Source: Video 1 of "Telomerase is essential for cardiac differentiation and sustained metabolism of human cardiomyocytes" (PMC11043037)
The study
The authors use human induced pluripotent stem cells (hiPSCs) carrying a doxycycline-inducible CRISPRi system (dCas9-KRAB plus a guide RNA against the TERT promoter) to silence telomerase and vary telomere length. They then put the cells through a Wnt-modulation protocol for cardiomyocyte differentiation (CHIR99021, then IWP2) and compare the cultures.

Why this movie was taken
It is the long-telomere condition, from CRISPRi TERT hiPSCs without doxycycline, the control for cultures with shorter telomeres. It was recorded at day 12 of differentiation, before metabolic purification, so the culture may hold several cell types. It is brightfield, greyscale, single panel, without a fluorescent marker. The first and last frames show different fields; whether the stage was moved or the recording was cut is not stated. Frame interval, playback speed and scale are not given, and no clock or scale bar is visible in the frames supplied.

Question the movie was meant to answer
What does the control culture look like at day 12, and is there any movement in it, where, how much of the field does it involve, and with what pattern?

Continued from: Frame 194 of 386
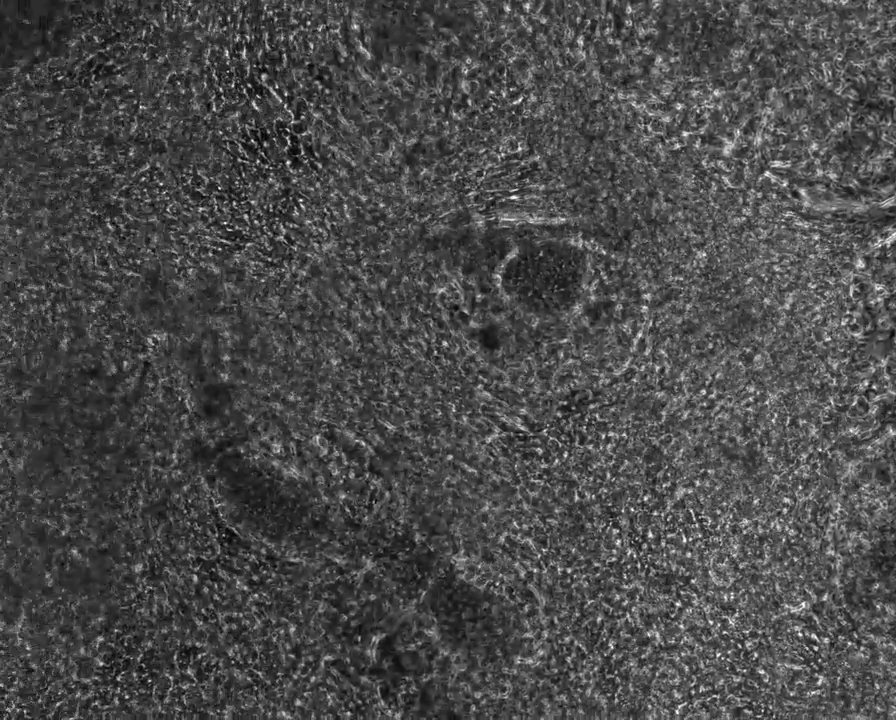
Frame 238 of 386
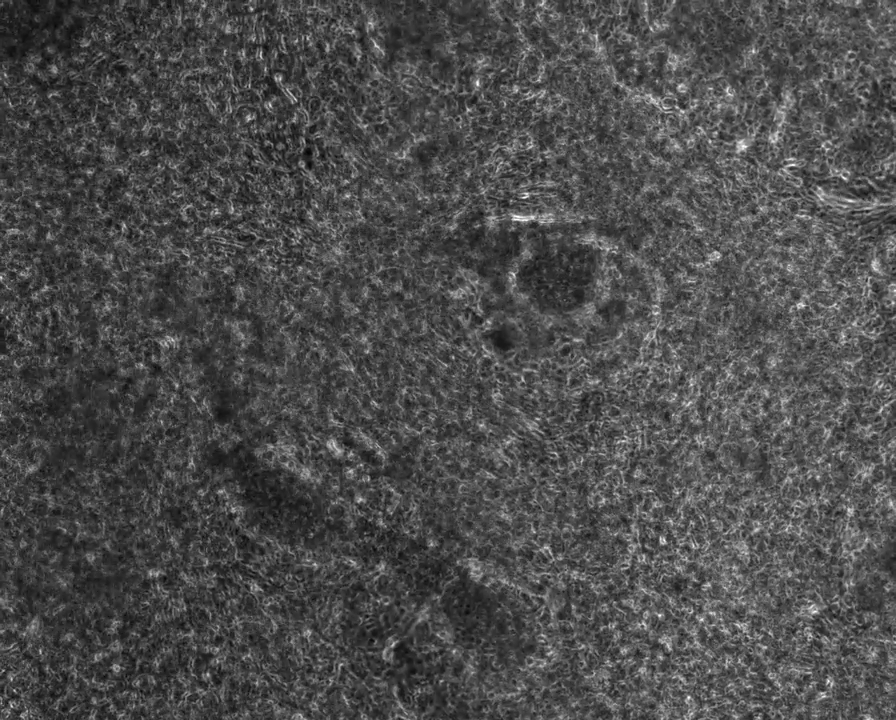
With the stage at rest, the long-telomere sheet beats twice, most displaced near frames 213 and 236 to 238. The coarse-contrast patch moves farthest, by about 1.2% of the field width; the elongated and round masses of the broken band move less than half as far, and the compact mound and its short bundle hardly move. The tissue between the coarse patch and the compact mound shortens by 2–3%, so the mound probably acts as a stiffer or better anchored point against which the sheet pulls.

The first beat also has an order. Tissue around the broken band is displaced first (frame 210), the coarse patch follows (213), and the band relaxes while the coarse patch is still displaced (215). That fits excitation spreading through coupled cardiomyocytes, although each picture lasts two or more frames, so its speed cannot be read. Frame 238 is still close to full contraction.

Cells also gradually gain ring-like outlines across the field, most likely a focus change and not remodelling. The splayed strands fade, the outer rim of the compact mound looks like a more continuous arc, and the coarse patch loses distinctness, so its appearance owed much to focal height. The broken band looks more continuous here, which weakens my preference for separate mounds.

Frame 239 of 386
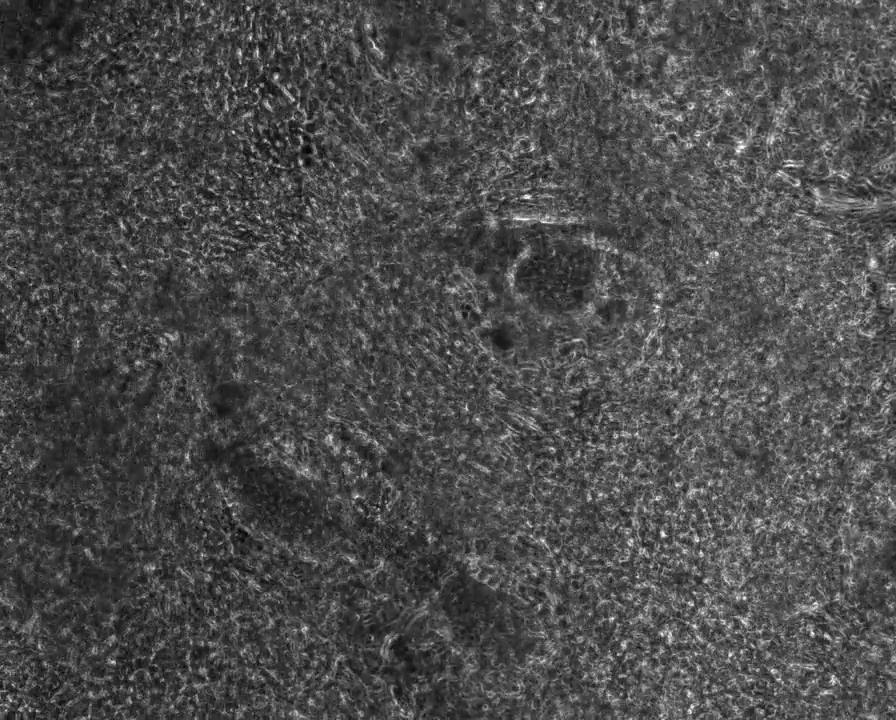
The sheet relaxes: the tissue that was held near full contraction springs back in this one picture change. The coarse-contrast patch and the masses of the broken band swing back toward their resting places, by about half a percent of the field width on average and more at the patch, while the compact mound and its short bundle shift little. Such unequal recoil is the second half of the beat that peaked at frame 236. The preceding picture had been repeated for about three frames, so the return looks more abrupt than it was.

Cell texture also changes across the whole field, faster than cells could remodel. Focus has most likely begun to swing back at the same moment; contraction lifting or thickening the layer may add to it, but that is a guess. Strands beside the compact mound and at the distant cord's tip become distinct again, the coarse patch regains its granularity, and the mound's outer rim looks less continuous, so the continuous rim and layered unit inferred from the drift are less certain.

The small round mass in the broken band is again distinct from the elongated one, so separate mounds remain possible.

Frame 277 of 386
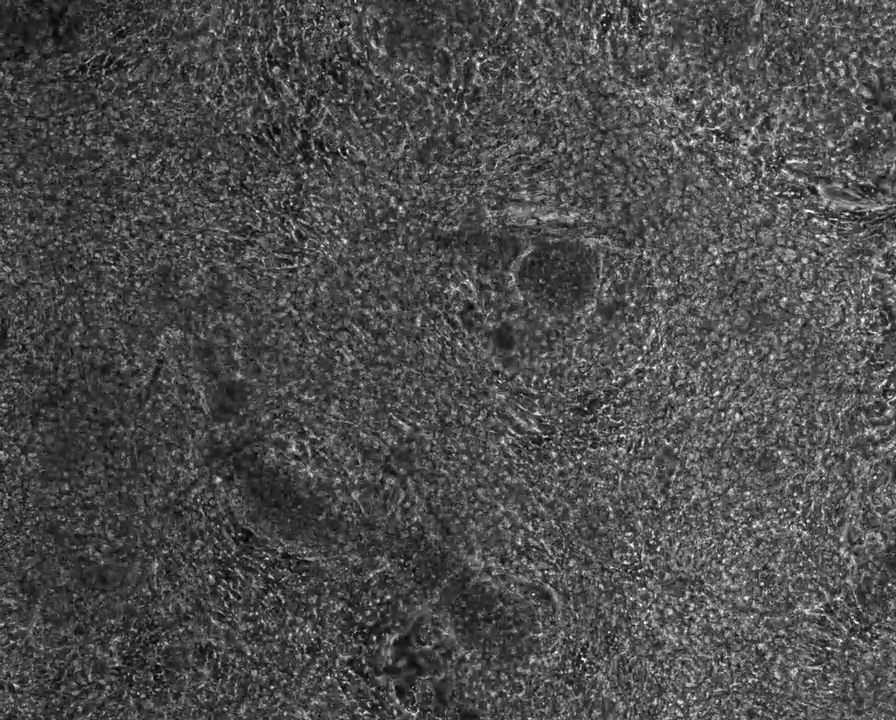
The long-telomere sheet finishes relaxing, lies still, then beats again with its peak at frame 258, 22 frames after the last. The beat follows the same path: tissue around the broken band is displaced first (255), then the coarse-contrast patch and its surroundings (258), and the band is back near rest while the patch is still recovering (260). The size, direction and order closely match the earlier beat at 213, so the same part of the culture probably leads each time and excites the rest. In the last frames the next contraction is starting. The compact mound again moves very little.

Cell texture becomes finer and more granular step by step across the field, most likely because focus is passing through the tissue. The coarse-contrast patch first strengthens and then softens, the short bundle loses its sharp strands, and the compact mound's core and inner rim stay distinct. These different responses again fit a sheet with relief, giving some support back to the layered reading.

The broader mass in the broken band now shows a granular interior and a curved rim along one side, resembling the compact mound. That favours neighbouring mounds, perhaps partly merged, over one uniform ridge. Whether the mounds or the tissue between them do the contracting remains unknown.

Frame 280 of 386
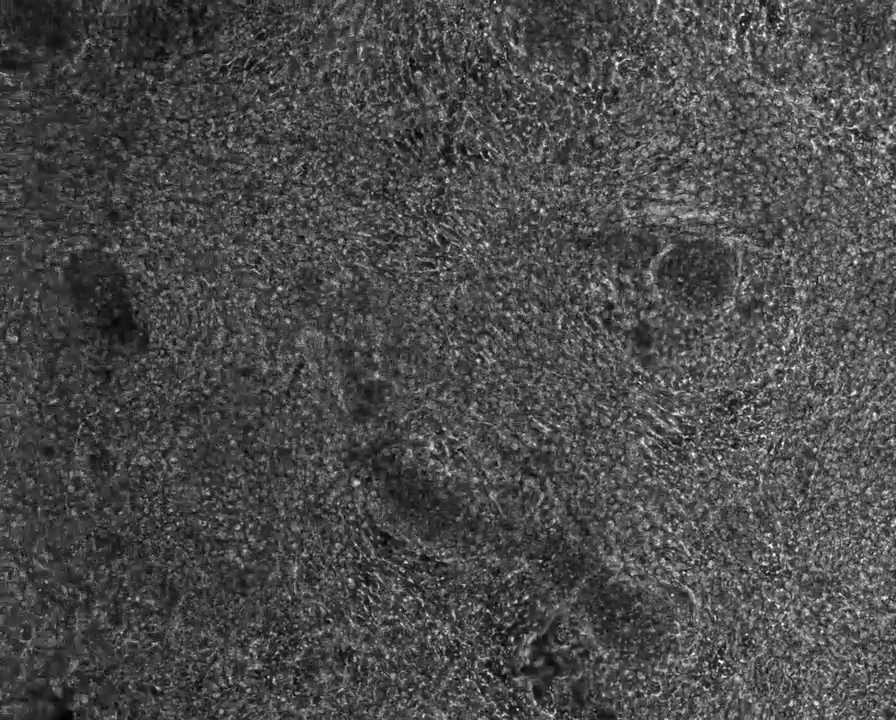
The contraction that was just starting develops as the stage carries the culture on in the same direction. Most of the motion is shared, but the coarse-contrast patch, the tissue beside the broken band and the compact mound now shift relative to one another, in the uneven way seen in earlier beats. This is about 22 frames after the peak at 258, so the rhythm continues through the move.

Cells at the newly exposed edge include a dense, elongated mound with a fairly sharp border, very likely the dark patch partly seen before. That supports its being a real thickening and not only edge softness. It sits in finely packed tissue without an obvious rim or cord of elongated cells, which again suggests that mounds can form without a surrounding cord, although detail at this edge is still poorly resolved. More dark patches enter nearby, so piling-up continues across the culture. Whether these mounds contain cardiomyocytes, or are only carried by them, remains unknown.

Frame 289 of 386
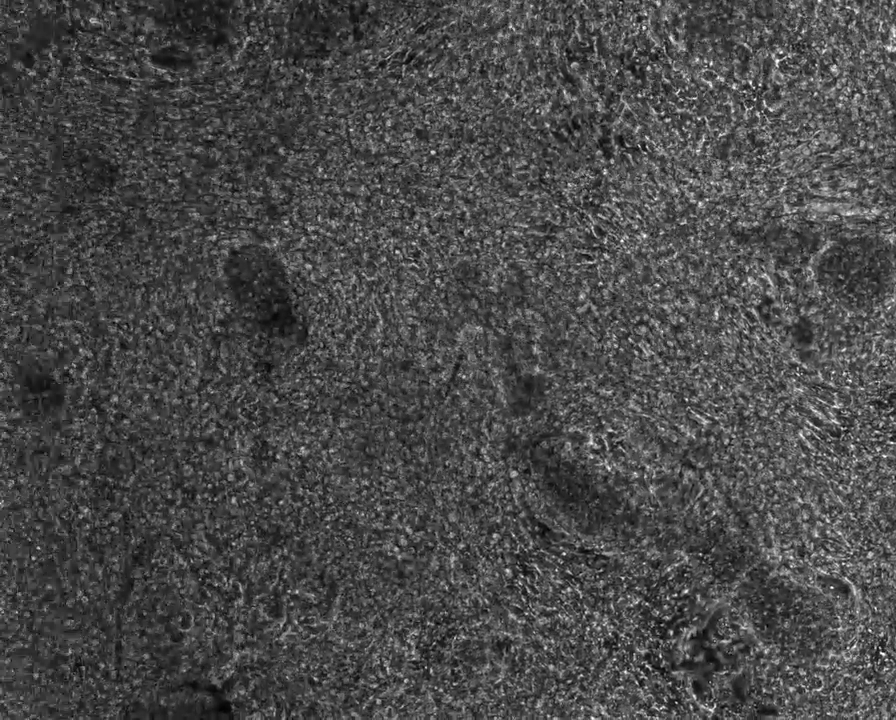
The long-telomere sheet relaxes from its beat and then rests, while the stage keeps moving it in the same direction. Between frames 280 and 283 the tissue on either side of the broken band and around the coarse-contrast patch shifts unevenly as it recoils. By 287 to 289 this distortion has almost gone, and the elongated mound, the compact mound and the broken band travel together with their resting spacing.

Now clear of the soft edge, the elongated mound keeps its dark, granular body and fairly sharp border, and still has no cord or obvious rim. This strengthens the case that cells can pile up without a surrounding cord. Nearby, however, elongated cells run in curved streams around larger dark masses only partly in view. Streams may form only once a mound is large enough to push or pull its neighbours into line, but that is a guess. A small, soft-edged dark patch also appears beyond the elongated mound, probably another thickening. None is identifiable as the source of the beat.

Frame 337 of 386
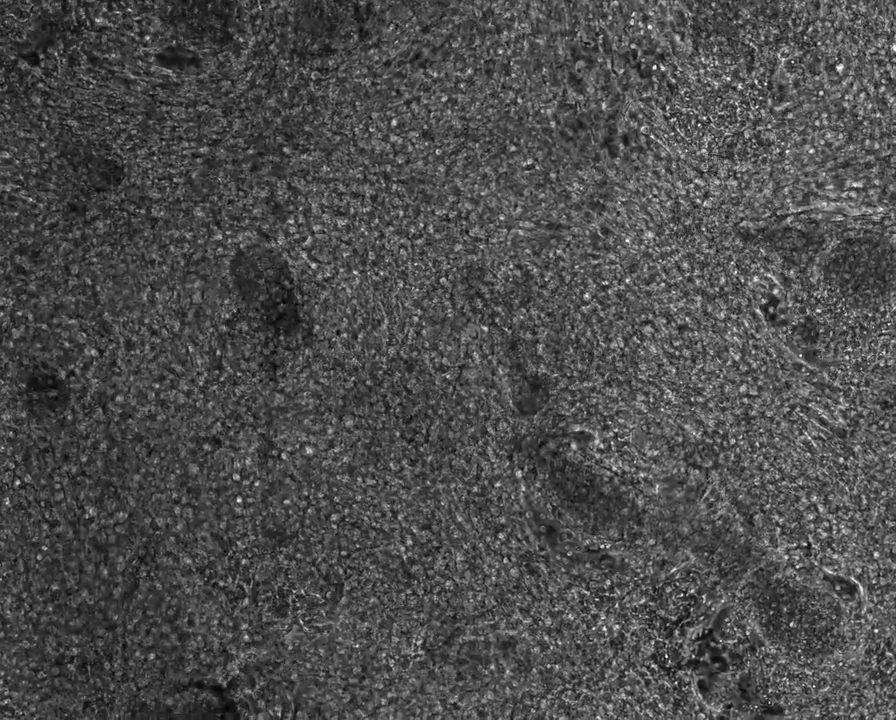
The long-telomere sheet beats twice with the stage at rest, most displaced near frames 304 and 325, and these are among its largest movements. Practically the whole field is displaced: the small patch beyond the elongated mound by about 1.2% of the field width, the elongated mound by about 0.8%, and the compact mound and the broad mass by only 0.1–0.2%. The tissue is drawn toward the side of the broken band and shortens by up to 3–4% next to it. The order is as before: tissue beside the band moves first (299), the rest follows (304), and the band is nearly at rest while the elongated mound is still recovering (306). By 313, and again by 337, all are back where they began, so the contraction leaves no lasting change. The elongated mound is moved along with its surroundings, and so is probably embedded in beating tissue, whether or not it contracts itself.

Cells gradually gain ring-like outlines while the coarse streaks beside the band fade, most likely a focus change. The small round mass gains a clear lower border and the broader mass a stronger curved rim, supporting neighbouring mounds within the band. The elongated mound still reveals no rim. Curved streams persist around the larger masses, compatible with packing or with tension from repeated pulling.

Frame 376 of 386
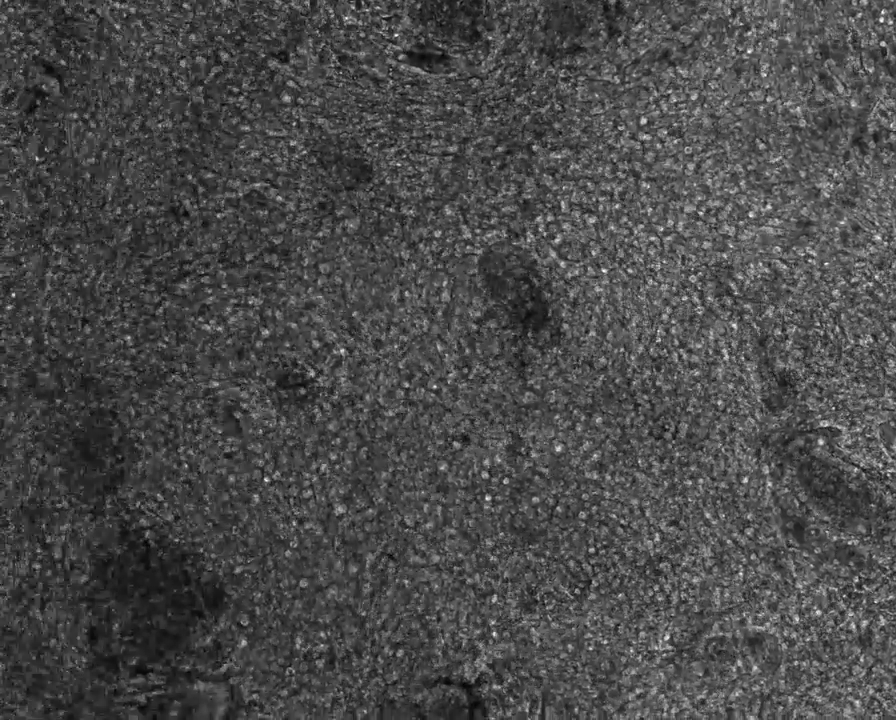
The long-telomere sheet beats twice more. With the stage still, it repeats the previous pattern almost exactly: tissue beside the broken band moves first (frame 344), the elongated mound and the tissue beyond it follow with the largest displacement (349), and the field is back at rest by about 358. The next contraction, near frame 369, begins just as the stage starts to move, and it relaxes while the culture is carried much further in the same direction. The 20 to 24 frames between beats show that the rhythm is fairly regular to the end of this stretch, within the two to five frames for which each picture is held.

The newly exposed culture contains a broad, irregular dark mass, larger than the elongated mound, with a fainter patch beside it; both are probably thickenings. No clear stream curves around the broad mass, which would weaken my guess that size alone triggers alignment, although detail at this edge is still poor. The small patch beyond the elongated mound keeps a dark core but looks less extensive away from the edge, so part of its earlier prominence was probably edge shading. Which of these structures contain cardiomyocytes is not shown.

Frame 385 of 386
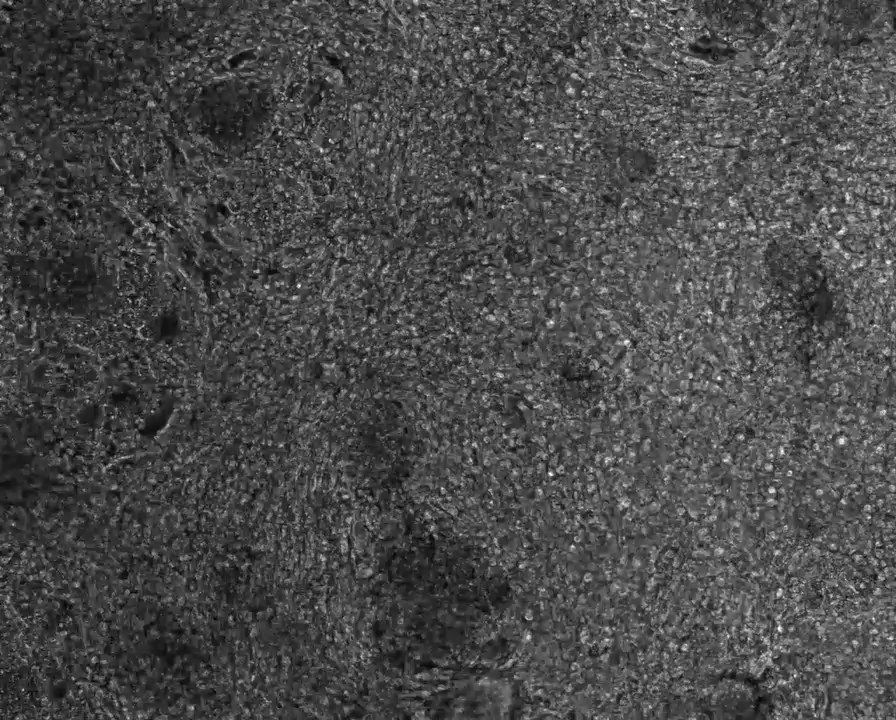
The long-telomere sheet is between beats as the movie ends. The stage carries it on at a fairly even pace and then stops, and the elongated mound, the broad mass and the small patches between them travel almost the same distance with little local distortion. The last contraction peaked near frame 369, so on the earlier rhythm the next would fall after the end.

Away from the edge, the broad mass is paler and more granular, so part of its darkness was shading, but it still looks like a thickening. Correcting the last note, faint streaks of aligned cells now flank its outer side, so its lack of streams no longer counts clearly against my size guess. Beyond it, a rounded mound with elongated cells nearby borders a looser area with sharp-edged dark clumps, so the mound-and-loose-patch pattern recurs.

Across the movie, this day-12 control is a continuous, uneven, mixed-looking sheet that contracts about every 22 frames in every stretch long enough to show a beat. The rhythm and recoil make functional cardiomyocytes very likely; the separate, one-directional travel comes from the stage. Which mounds, cords or fine tissue generate the force remains open, because passive cells are carried along too.

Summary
Wnt activation followed by blockade of Wnt secretion is known to steer hiPSCs through mesoderm towards cardiomyocytes, whose calcium-driven sarcomere shortening can spread through gap junctions. This day-12 long-telomere control forms a continuous sheet, with no widespread detachment, in which finely packed cells, looser patches, dense mounds and cords of elongated cells alternate, and the sheet beats. No clock is given, so times are frame numbers. Contraction and recoil recur about every 22 frames, with peaks near 14, 37, 59, 81, 103, 124, 147, 169, 191, 213, 236, 258, 280, 304, 325, 349 and 369. They are clearest while the stage is at rest (about 28–76, 115–164, 196–277 and 292–367) and are also detectable as local distortion while it moves. Separately, the whole sheet is carried in one direction from 1 to 26, 77 to 115, 165 to 196, 278 to 292 and 369 to 385, almost certainly by the stage. Gradual texture changes are probably focus, and the cells return to the same resting places after each beat, with no clear remodelling.

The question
The movie answers this well. The control culture is a confluent, uneven, probably mixed sheet with spontaneous, rhythmic, widespread contraction. In the first two still fields about 80–90% of the area is displaced at each peak, and in the last two nearly all of it, by up to about 1.2% of the field width; local shortening is about 2–4%, with some fine tissue stretched. These fractions include tissue that is merely pulled, so they overstate the contractile area. Loose patches bordered by cords (45–59, 136–145) and the compact mound (203–213) move least. Beats are fairly regular and repeat in direction and order. Real rate and speed cannot be given without a clock, and pictures are held for two to five frames. Functional cardiomyocytes are very likely present. In three still stretches of the companion short-telomere recording no comparable movement was found, but one recording of each condition cannot establish an effect of telomere length.

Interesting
First, each beat crosses the later fields in the same order: tissue around the broken band moves first, the coarse-contrast patch or the elongated mound follows, and the band relaxes first (210–215, 255–260, 299–306, 344–351). This fits excitation spreading from a fixed leading region, as sheets of hiPSC-derived cardiomyocytes do (PMC7511828), though a mechanical pull passed along could contribute. I am confident of the order, less of the cause; fast calcium or voltage imaging with and without gap-junction block would test it.

Second, the pull is uneven. Fine tissue between two cord systems is stretched about 5% while cells on either side draw apart (124, 145), and the compact mound hardly moves beside a patch that moves farthest (213, 258). Probably contractile regions are separated by passive or stiffer tissue, such as the fibroblast-like non-cardiomyocytes that such differentiations also yield (PMC6978788). Staining the same field for cardiac troponin T and vimentin would show whether strain maps onto cell type.

Third, dense mounds recur, some rimmed by curved cells and others, such as the elongated mound (289–337), without an obvious rim, and cords form branching networks beside looser patches (79–112). They could be local outgrowths, sorted cell types or structures shaped by repeated pulling. I am fairly sure they recur, but unsure of their origin; time-lapse from earlier days, with and without a myosin inhibitor, would separate these.

